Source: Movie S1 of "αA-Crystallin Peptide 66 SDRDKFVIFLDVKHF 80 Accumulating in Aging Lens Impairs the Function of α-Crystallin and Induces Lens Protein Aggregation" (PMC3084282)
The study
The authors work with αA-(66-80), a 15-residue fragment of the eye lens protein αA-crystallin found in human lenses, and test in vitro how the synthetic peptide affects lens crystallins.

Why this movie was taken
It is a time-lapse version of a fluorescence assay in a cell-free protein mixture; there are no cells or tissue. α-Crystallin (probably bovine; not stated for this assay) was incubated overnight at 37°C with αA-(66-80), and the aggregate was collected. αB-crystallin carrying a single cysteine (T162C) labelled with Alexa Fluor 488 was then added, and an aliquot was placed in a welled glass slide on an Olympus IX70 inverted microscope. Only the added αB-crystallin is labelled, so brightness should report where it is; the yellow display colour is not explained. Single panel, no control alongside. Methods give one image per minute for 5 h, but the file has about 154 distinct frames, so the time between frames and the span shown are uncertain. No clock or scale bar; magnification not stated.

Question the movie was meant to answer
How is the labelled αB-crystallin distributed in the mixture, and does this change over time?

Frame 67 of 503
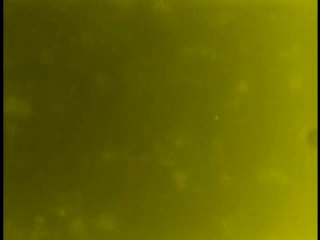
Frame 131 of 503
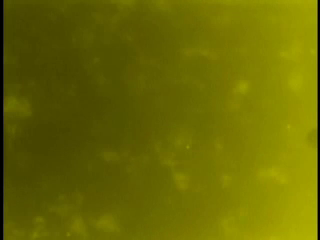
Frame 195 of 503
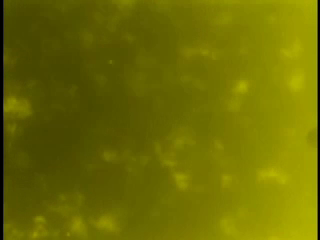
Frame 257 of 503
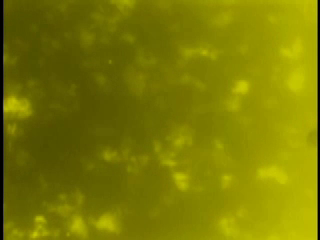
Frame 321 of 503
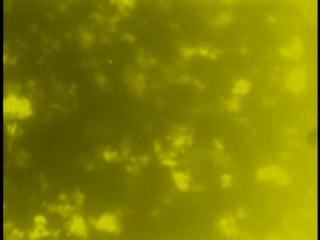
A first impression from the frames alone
ΑB-crystallin uptake by existing deposits accelerates instead of slowing. Frames show: patches already hinted at early gain contrast slowly at first, then much faster between about frames 195 and 321, while keeping their positions and layout. Knowledge: subunit exchange or binding to a fixed number of sites should normally be fastest at the start and then slow. Inference: bound αB may create or expose sites for more αB (cooperative co-aggregation), or the deposit may loosen so protein penetrates faster. A non-linear display, changing focus or an uncertain frame interval could distort the curve.

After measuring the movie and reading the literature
Labelled αB-crystallin joins old clumps faster with time
In one time-lapse without a control, all 30 measurable fixed clumps of lens protein brightened slowly at first and typically three to five times faster later, instead of fastest at the start as simple binding or subunit exchange would predict; the cause is untested.

Filling fixed sites, or swapping labelled for unlabelled subunits, should be fastest at the start. αA/αB exchange is fitted with one exponential and αB binding to α-synuclein fibrils with a fixed number of sites. This movie shows the opposite, but it is one movie, without control, raw images or time stamps, and the cause is untested.

Fixed deposits, faintly labelled from the first frame, gain contrast from 3.4 to 8.0 grey levels by frame 130 and to 37.7 by frame 385. All 30 deposits that stay below the display ceiling are faster late than early, by a median of about 3.6-fold; 29 of 30 curve upward. No acceleration is resolved before frame 131: only 15 of 30 speed up between the first two windows. Later it is gradual, and 23 of 30 are fastest in the last window. Of 20 patches chosen only from early frames, 18 accelerate and two hardly brighten.

Display distortion is unlikely. A simulated straight-line uptake passed through strongly convex displays gives a late/early ratio of at most 1.41. A speck that landed near frame 144 gains 16% while deposits triple, though it is a single reference. My earlier argument from the shared curve shape failed its control and is withdrawn. Focus is a minor rival: one-pixel blur would be detected, less would not, and wide apertures accelerate too. Unequal time steps cannot be excluded, because the file holds about half the images the Methods imply.

The first reader proposed that captured αB creates sites for more. The mean does grow at a nearly constant fractional rate between frames 67 and 321, but deposits with more early label did not grow significantly faster later (rho 0.24 and 0.16). Together with similar half-times throughout the field and no edge-to-centre delay, this points as much to a field-wide change: slow loosening of the deposits, evaporation, warming or light damage. I therefore lower self-reinforcement to 0.2.

The paper says binding starts soon and aggregates enlarge, and shows dim and bright time points; I found no uptake curve in the passages and figures read. Accelerating kinetics are ordinary in protein aggregation (established knowledge), so this is a new case of a known kind. Time-stamped raw images in sealed, temperature-controlled wells, with deposits pre-loaded with unlabelled αB, would separate the explanations.

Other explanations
1. Field-wide change of conditions (evaporation, warming, light damage): 0.27. For: half-times cluster at frames 263-284, load does not predict growth, background rises 95 to 116, αB exchange is steeply temperature dependent (19 kcal/mol), microscope temperature/sealing not found in the Methods passage. Against: a 22% concentration rise alone is small for a 3-5-fold rate rise; warming should finish early. Not testable here.
2. Uneven acquisition times: 0.1. Even playback does not prove even acquisition; about 150 images against 300 stated.
3. Display/gain: 0.04. Simulated linear uptake through convex displays up to power 6 gives late/early at most 1.41 (observed about 3.6) and 0.44 of final at frame 195 (observed 0.25); taking even the twelfth root of pixels leaves last/first slope 3.9. Against me: frame-to-frame level jumps up to 5.
4. Focus: 0.04. Blur control is detectable (fine/coarse ratio 0.316 sharp, 0.275 at 1 px, 0.211 at 2 px); movie 0.29 rising to 0.32, so under 1 px blur early cannot be excluded. Against me: a coarser ratio rises 0.25 to 0.49, like blur of 4 px clearing, but after subtracting the first frames this trend reverses (0.75 to 0.54), so it reflects illumination gradient and noise. Wide apertures accelerate too (1.8 to 8.6).
5. Specks settling on deposits: low; specks per image 1.4, 3.1, 1.4, 0.9, 0.9, 0.9 while uptake rises, 2.1 after clipping starts.
6. Inward diffusion alone: low; edge 0.12/0.24/0.41 versus core 0.12/0.26/0.46 at frames 131/195/257 in 12 deposits; half-time unrelated to area (rho -0.11). Widefield blur limits this.

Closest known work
Nearest opened: PMC8463877 (passages): αB-crystallin binding to preformed α-synuclein fibrils over time, fitted by second-order binding to a fixed number of sites. Same: αB joining an existing aggregate. Differs: other aggregate, and a non-accelerating model.
PMC3084282 (source, passages): same experiment; binding and enlargement, no kinetics.
PMC2568893 (passages): same αBT162C-Alexa 488, soluble exchange rate only.
PMC3275625 (passages): αA/αB exchange, single exponential, soluble.
PMC4933968 (passages): temperature dependence of αB exchange.
PMC8049310, PMC13088209 (passages): αA66-80 fibrils; αB with desmin-fragment amyloid; no αB-uptake curve in the passages read.
PMC6939022 (abstract only): lag and growth phases in crystallin chaperone light-scattering assays.
Left as new: an accelerating αB-uptake curve on peptide-α-crystallin aggregates, in one movie. A 2013 follow-up recalled from memory was not found by the open search and is unchecked.

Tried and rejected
Linear and saturating uptake; display, drift, clipping and late-selection artefacts. Withdrawn: curve collapse as a display test. Wrong dark-spot coordinates in a check, redone in a check. Non-supporting results: 15/30 for the first step of acceleration; 1/30 deposits fastest in the first window; 1/30 without clear upward curvature; 2/20 early patches not accelerating; load not predicting growth; a weak vertical half-time trend (rho 0.45, p 0.013, uncorrected); speck rise of 16%; possible sub-pixel early defocus. Only one usable reference speck.

